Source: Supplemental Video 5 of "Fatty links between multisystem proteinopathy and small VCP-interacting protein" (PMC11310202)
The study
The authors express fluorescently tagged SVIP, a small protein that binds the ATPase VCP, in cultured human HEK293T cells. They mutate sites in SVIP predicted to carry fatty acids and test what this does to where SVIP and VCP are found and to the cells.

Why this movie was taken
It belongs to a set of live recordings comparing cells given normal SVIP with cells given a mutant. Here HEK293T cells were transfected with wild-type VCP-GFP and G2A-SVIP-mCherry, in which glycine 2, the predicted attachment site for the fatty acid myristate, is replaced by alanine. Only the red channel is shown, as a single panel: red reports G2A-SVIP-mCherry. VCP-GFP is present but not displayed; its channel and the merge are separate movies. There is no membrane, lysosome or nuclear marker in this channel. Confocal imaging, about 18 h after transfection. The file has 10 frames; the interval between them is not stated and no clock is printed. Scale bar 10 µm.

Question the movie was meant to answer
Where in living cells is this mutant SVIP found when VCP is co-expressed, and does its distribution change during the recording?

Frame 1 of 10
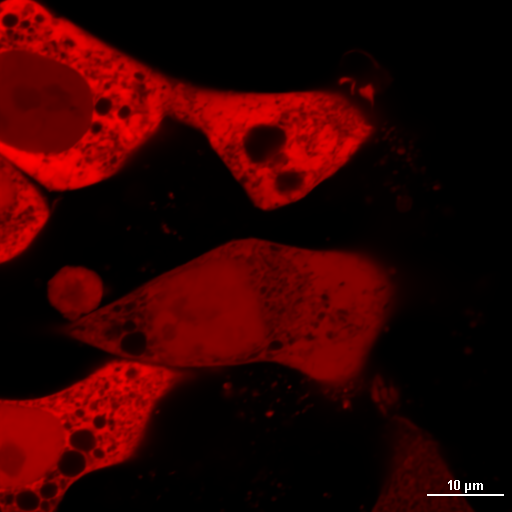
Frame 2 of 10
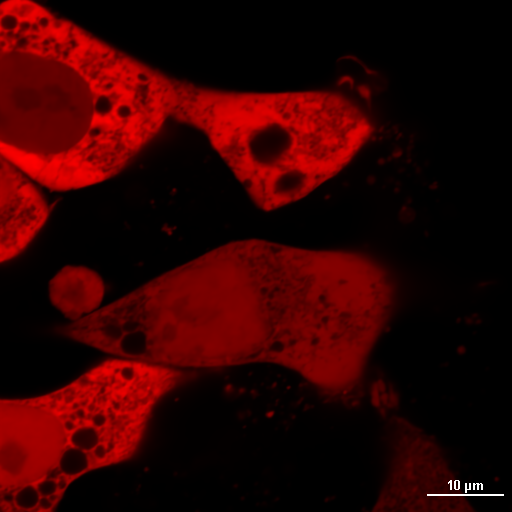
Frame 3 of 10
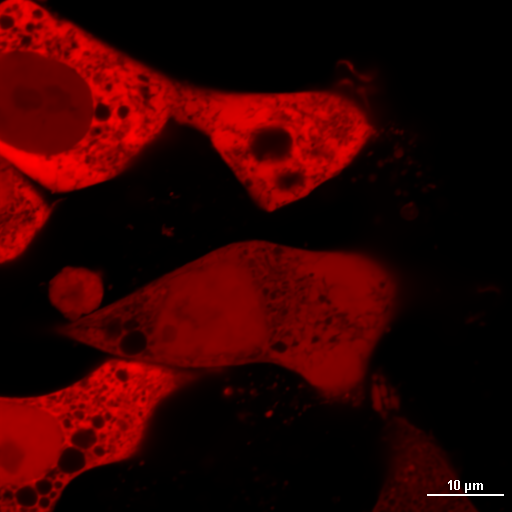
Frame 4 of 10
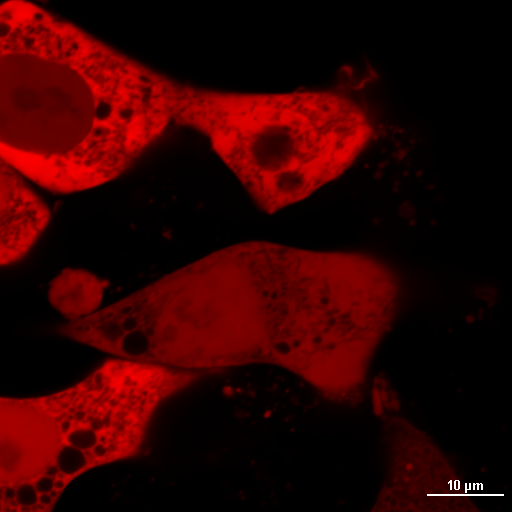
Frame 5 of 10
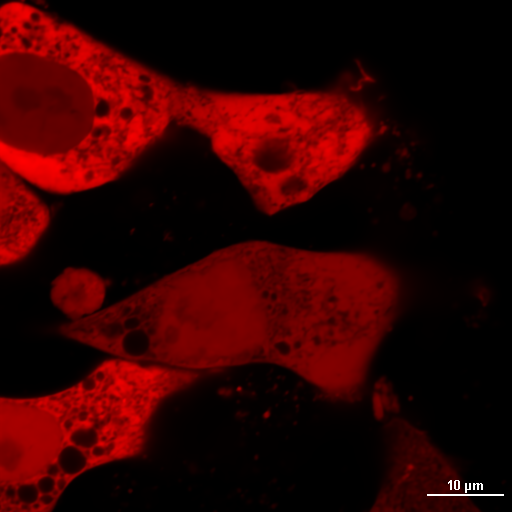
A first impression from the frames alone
Each cell holds a different, stable nuclear share of G2A-SVIP. Seen: the upper-left nucleus is much dimmer than its cytosol, while the lower-left and central nuclei approach cytosolic level. The earlier estimates were about 0.4, 0.8 and 0.9, and the order does not change over the movie. Established: a fusion of this size could diffuse through nuclear pores, so free protein should partition similarly in every cell. Inference: something cell-specific sets the share. Retention by cytoplasmic VCP fits the companion channel, where the upper-left cell has about 1.6 times more VCP than the lower-left cell. Slow pore exchange, a recently rebuilt nucleus or out-of-focus cytoplasm could also contribute. If retention holds, nuclear SVIP would be a live readout of its binding to VCP.

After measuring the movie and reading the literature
Cells differ in how much SVIP enters nuclei
Four neighbouring cells keep different and nearly constant shares of a lipid-free SVIP protein in their nuclei; binding to VCP in the cytoplasm may contribute, but this is untested, and two cells with the same SVIP/VCP ratio differ more than twofold.

The controls that would settle the cause (mCherry alone live, G2A with a VIM mutation, photobleaching) do not exist in these files. What follows is a confirmed observation with an untested cause.

SVIP without myristate is not held on membranes and fills cytosol and nucleus. In 4 of 4 measurable cells the nuclear share is nearly constant over ten frames: 0.41 upper-left, 0.94 central, 0.80 lower-left, about 0.84 in a partial nucleus at the left edge (SD 0.007-0.037). VCP-GFP is nearly absent from nuclei and serves as a haze gauge; corrected values for the first three are 0.39, 0.93 and 0.80. The clear difference is one cell against three.

Retention by cytoplasmic VCP is only partly supported. In the focal movie the SVIP/VCP ratio fails: 3 of 5 rankable cell pairs contradict it. The central and upper-left cells have equal ratios (1.00, 1.03) but shares that differ 2.3-fold, and the upper-left cell has 1.8 times more of both proteins yet less nuclear SVIP (97 vs 121). One shared 1:1 equilibrium would not give this. Three dim cells in Video 9 also go against the ratio, although they lie near the signal floor. The authors read G2A-SVIP in the anti-GFP pull-down as background.

On the other side, the 2 of 2 bright cells in Video 9 follow the ratio (0.58 at 1.7; 0.14 at 0.67), a contrast that bleed-through could shrink but not abolish. In this movie the single VCP-rich cell has the lowest share, an after-the-fact match. In the neuron figure, G2A-SVIP fills the nucleus beside GFP but not beside VCP-GFP (one neuron each). Anti-mCherry pull-down recovers VCP. I put retention as a contributor at 0.6.

Something else probably varies too: an mCherry product that cannot bind VCP (a lower blot band), recent division, or competing cofactors. None is tested. Intensities are display units with an unknown black level.

The paper gives nuclear G2A-SVIP as group means and names the tag or a hidden nuclear signal as reasons. Its figures display the spread without comment. The 2011 SVIP study follows VCP, not nuclear SVIP. Partner retention is a familiar mechanism, so this is at most a new case of a known kind. Nuclear SVIP is not usable as a live readout of VCP binding from these data.

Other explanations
None is excluded by a control; several may act together, so the probabilities below overlap.

1. An mCherry-containing product that does not bind VCP, varying per cell (about 0.25). For: lower band in Fig 2A and in one input gel of Fig 3C; one round body is red with almost no GFP. Against: band identity unknown; no per-cell data.

2. History: recent nuclear reassembly, slow pore exchange or unbalanced expression (about 0.25). For: C's nucleus is irregular with slightly more GFP (8-11% vs 3.5%). Against: shares nearly flat; no mitosis filmed.

3. Display offset or GFP bleed-through as main cause (0.1). Bleed-through can be at most the lowest red/green seen: 0.72 here, about 0.41 in Video 9. At that limit Video 9's middle cell rises from 0.14 to about 0.36 and the left cell from 0.58 to about 0.76 (inference), so the contrast shrinks but stays. It cannot split A from C, whose ratios are equal. Black level is unknown (background reads 0).

4. Ordinary pore partition with no binding (about 0.15). Against: mCherry alone gives bright nuclei in the few cells visible in Fig 3A, but these are projections.

5. Out-of-focus cytoplasm as cause of the A, C, D spread (about 0.05). Against: nuclear GFP limits it to about 10%.

6. Endogenous VCP or other cofactors competing: not testable.

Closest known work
Nearest opened: PMC11310202 (source): same constructs, nuclear G2A-SVIP as a population mean and shown in figures. Left as new: per-cell values, their constancy in one movie, and the A/C counterexample to ratio control.
PMC3164199 (opened, targeted passages): SVIP moves p97/VCP to membranes, needing myristoylation and the VIM; G2A does not relocalize VCP. Same pair and mutant, but it follows VCP, not nuclear SVIP.
PMC9728996 (opening of abstract only): GDOWN1 cytoplasmic retention; same general idea, different protein.
PMC3641059 (opening of abstract only): live-cell translocation to read protein interaction; different method.
Retention by a cytoplasmic partner is established cell biology. Six searches showed no title or abstract relating nuclear SVIP to VCP level cell by cell.

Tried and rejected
- SVIP/VCP ratio as sole control: 3 of 5 rankable cell pairs go against it.
- Single shared 1:1 equilibrium: contradicted by cells A and C (reasoned), assuming no unknown black level.
- Haze, misregistration, saturation and channel frame mismatch: do not account for the A, C, D spread.
- Video 9's three dim cells as firm data: nuclei at about 9-16 units near a floor of about 4, bleed-through unresolved; they go against the ratio rule.
- MOESM12 as R155H + G2A: dying cells with punctate red, resembling R155H + WT-SVIP, so the catalogue label looks swapped.
- Fixed-cell figures as quantitative controls: maximum projections.

